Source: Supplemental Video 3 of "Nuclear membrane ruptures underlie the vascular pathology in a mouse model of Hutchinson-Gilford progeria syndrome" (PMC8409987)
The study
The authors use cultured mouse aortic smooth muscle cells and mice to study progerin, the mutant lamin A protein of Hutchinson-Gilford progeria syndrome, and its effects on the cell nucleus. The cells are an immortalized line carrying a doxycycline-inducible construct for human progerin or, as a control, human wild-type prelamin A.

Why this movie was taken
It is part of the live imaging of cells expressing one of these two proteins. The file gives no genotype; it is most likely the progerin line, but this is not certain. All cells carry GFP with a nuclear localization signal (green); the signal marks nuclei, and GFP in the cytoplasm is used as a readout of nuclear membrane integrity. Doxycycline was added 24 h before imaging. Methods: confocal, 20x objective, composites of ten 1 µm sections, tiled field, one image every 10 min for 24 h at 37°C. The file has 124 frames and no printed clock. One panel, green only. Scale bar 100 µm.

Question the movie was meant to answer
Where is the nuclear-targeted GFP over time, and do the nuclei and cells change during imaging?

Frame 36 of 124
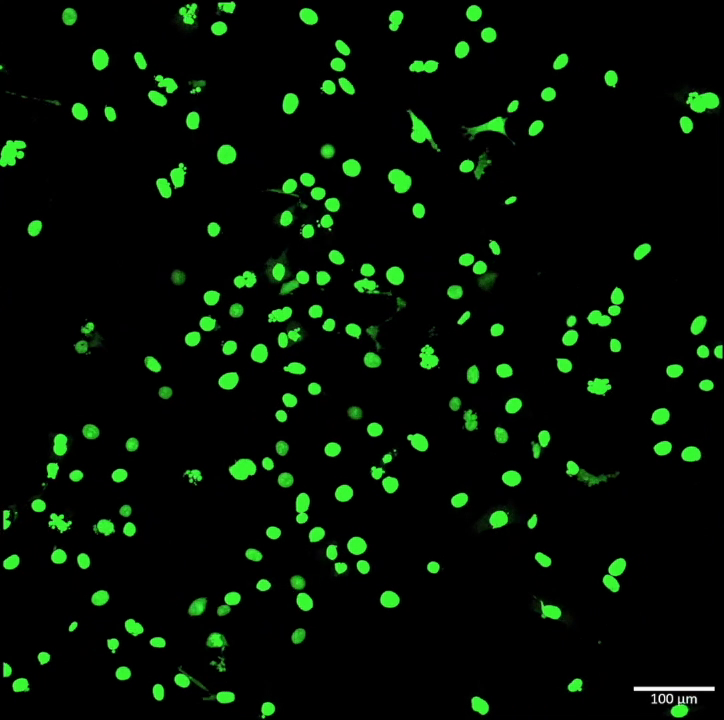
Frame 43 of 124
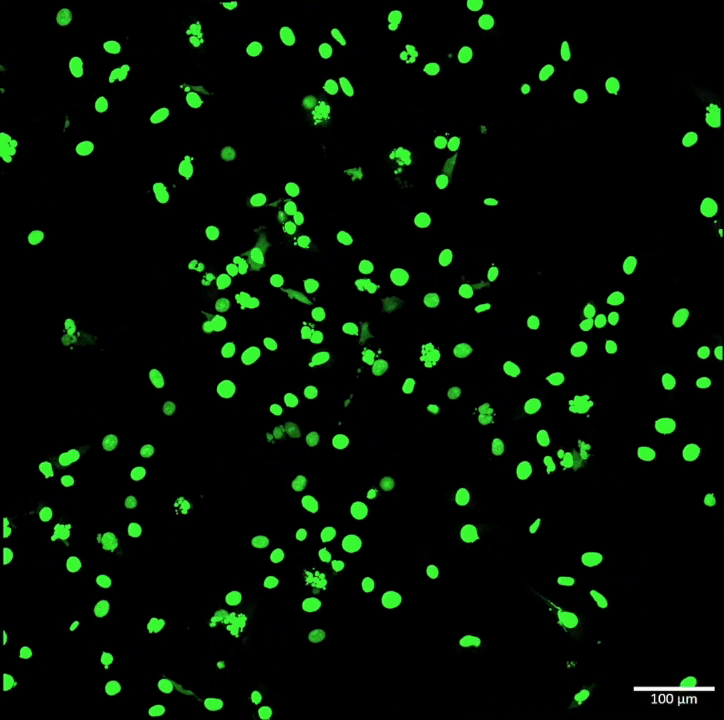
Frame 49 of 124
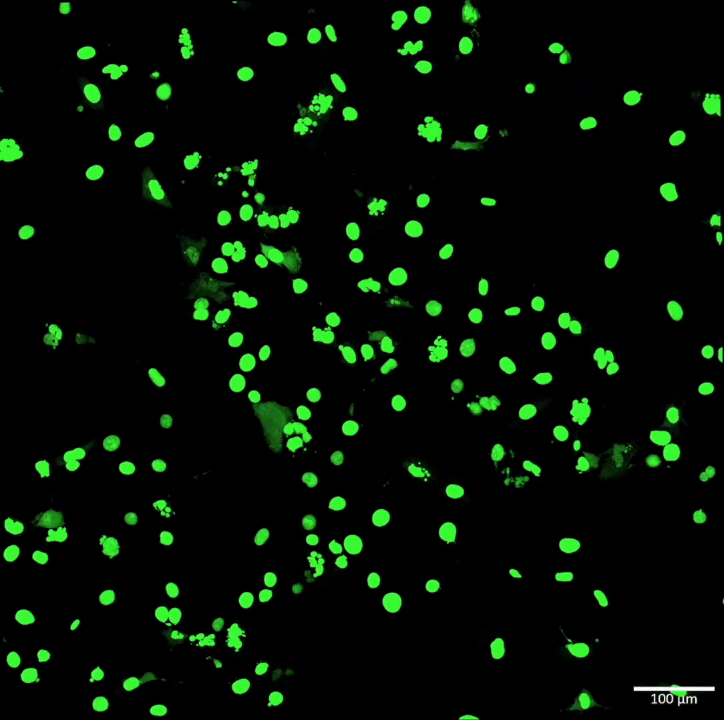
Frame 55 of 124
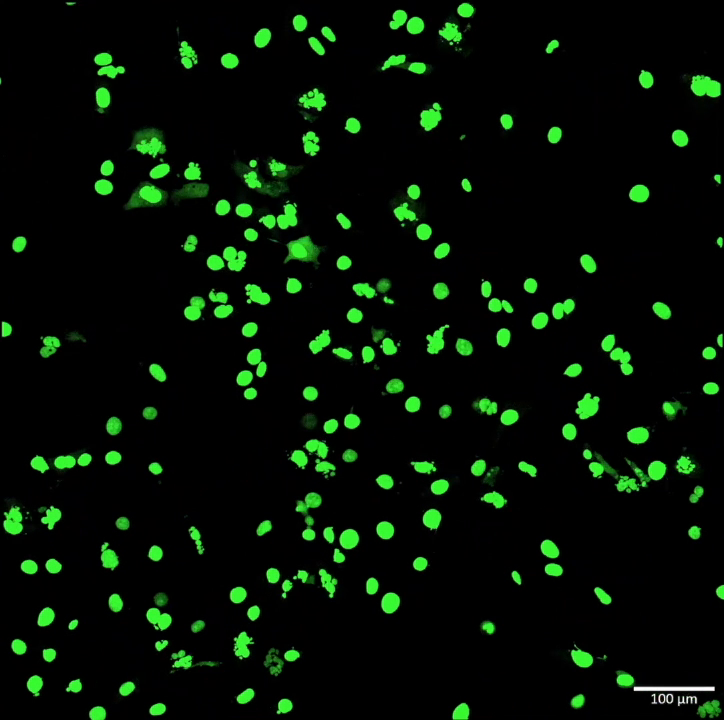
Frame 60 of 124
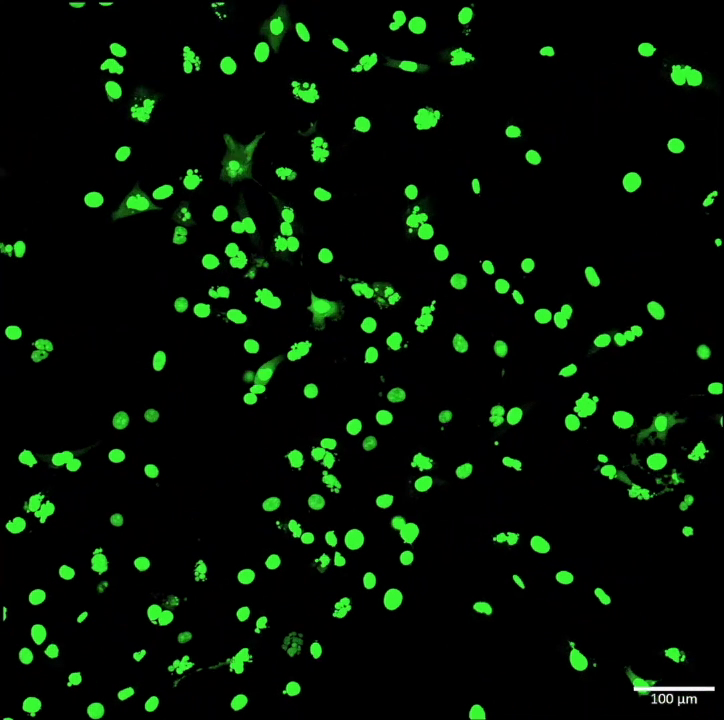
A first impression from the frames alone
Barrier loss in a still-spread cell precedes rounding, and the cell exits as one multi-micronucleated body, so many apparent ruptures may be failed divisions. Seen: a bright nucleus floods a spread cell, a dim sphere replaces it 10-20 min later and holds for roughly 20-70 min, and GFP then reappears in many beads, usually in one hazy cell. Clean pairs of daughters are rarely seen. Known: the mitotic envelope opens, and chromosomes that fail to stay together rebuild separate micronuclei. BAF normally helps them form a single nucleus. Inference: the spheres hold for less time than a typical drug-induced mitotic arrest with slippage, so chromosome clustering or envelope reassembly may be failing. If so, a cytoplasmic-GFP count would mix interphase ruptures with mitotic events, and the irregular nuclei would be a mitotic product. The genotype is unconfirmed, so progerin's role is not shown here.

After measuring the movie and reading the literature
Cell divisions increasingly end in bead-like nuclei
In the probable progerin movie about half of the early divisions scored gave two clean daughters, but after about six hours 17 of the 18 scorable ones came out as clusters of small nuclei after a longer rounded phase; whether progerin causes this, and how far it affects the paper's count of nuclear leaks, is untested.

A dividing cell opens its nuclear envelope, so nuclear-targeted GFP fills it without damage. The reader saw this followed by rounding and a cluster of small nuclei, and asked whether many ruptures are failed divisions. No DNA marker, mitotic block or genotype label is available, so cause is untested.

The sequence is present in all three named cells. Movie 2 supplies a reference: similar spheres carry a straight bar like a metaphase plate and often split into two equal nuclei. Movie 1 adds DIC: a phase-bright round cell exits three-lobed. Most spheres are therefore very probably mitotic cells.

My first catalogue suggested that movie 3 almost never divides cleanly. A second search, for daughter pairs, overturned that: short clean divisions had been missed. What survives is a change over time. Before about six hours movie 3 gives 5 clean and 4 multi-bead exits, like movie 2; afterwards 1 and 17. Movie 2 does not change (9 and 6, then 7 and 6). Unscorable events could weaken this: if all five late ones were clean, p rises to 0.21.

The rounded phase also lengthens. Among multi-bead exits alone the trend holds (Spearman 0.79, n=21), with a median of 70 min against 40 in movie 2. Times assume that regularly spaced frames were dropped; the movie difference over all timed events remains without that correction. Lengthening favours delayed or failed segregation over envelope reassembly alone. Light damage could produce the same worsening, and the line divides poorly anyway: 12 of 28 exits in movie 2 are abnormal.

Flooding before rounding is ordinary, since cleanly dividing cells do it too. The attack on the rupture count is not supported. Interphase leaks keep a visible nucleus and refill, and the paper's followed progerin cell leaks that way repeatedly. The supplement scores only 21 of 915 prelamin A cells as ruptured, too few if every division had been counted in a proliferating culture. Failed divisions might still be misread: Figure 1E captions the followed cell's end as ruptures and death, although it rounds and exits in three lobes. A later study of such cells blocked mitosis to make counting easier.

Progerin is already linked to faulty kinetochores, segregation and cytokinesis in fibroblasts. This is a new case of a known kind, in one unlabelled field. The decisive test is a DNA marker in labelled progerin and prelamin A cultures at matched light dose.

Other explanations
1. Flooding before rounding is ordinary envelope breakdown (0.9 for that part): cleanly dividing movie 2 cells flood while spread (575,635 f49; 624,123 f52). 
2. Phototoxicity or culture stress (0.3 as main driver): fits the within-field worsening equally well. Movie 2 did not worsen and grew, but its light dose is unknown. Test needed: matched dose; cannot be run. 
3. Faulty envelope reassembly/BAF-type micronucleation as primary (0.2): gives beads, but not by itself the longer sphere phase or multi-lobed cleavage; may coexist. Test needed: BAF/lamin imaging; cannot be run. 
4. A polyploid, multipolar-prone immortalized line: contributes for certain (12 of 28 in movie 2, 4 of 9 early in movie 3); does not explain the late shift alone. 
5. Rounding without mitosis (0.07): against it are bars and bipolar controls; a DNA marker is needed. 
6. Apoptosis: a minority. A bright shrinking cell was excluded (480,130 f39-46); some of the 5 unscorable may be deaths.

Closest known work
Nearest opened: PMC5029735 (passages). Progerin in HGPS fibroblasts removes CENP-F from kinetochores, raises lagging chromatin and binucleated cells, slows anaphase exit and delays envelope reformation. Same: failed segregation and cytokinesis with progerin. Differs: patient fibroblasts, staged fixed cells in the passages read. Left as new: live smooth muscle cells, worsening within one field, exit as many micronuclei; progerin dependence is not shown here. 
PMC12290114 (passages): later aortic SMC study, same kind of NLS-GFP imaging on the same microscope model; added mitomycin C because inhibiting mitosis 'greatly facilitated quantification of NM ruptures'. Same: mitosis interferes with the assay. Differs: no failed mitoses in the passages found. Counts against the broad claim insofar as its abstract still attributes ruptures to progerin; arrested-cell rates were not obtained. 
PMC13761373 (abstract only): blebs form within 12 h of mitotic exit, then rupture. 
PMC2851613 (abstract only): micronuclei arise at mitosis and beget more. 
Dechat 2007 and Cao 2007: recalled leads, not retrieved.

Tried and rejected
First sphere detector: 70 and 123 candidates, many dim neighbours; replaced. The first 21-to-1 outcome ratio for movie 3 was wrong: the pair search found 4-5 missed clean divisions, nearly all early. That search also has false positives and is incomplete: movie 2 gained about 76 objects net (134 to 210, some by inflow or detection), more than the 28 exits scored. The haze count (hazy objects with beaded nuclei 0 of 9 to 9 of 21 in movie 3) mistakes dim nuclei for haze in movie 2, so is not compared. Rejected: early flooding as abnormal; uniform 10-min spacing. Against: movie 2 duration trend p=0.08; early movie 3 no different from movie 2.

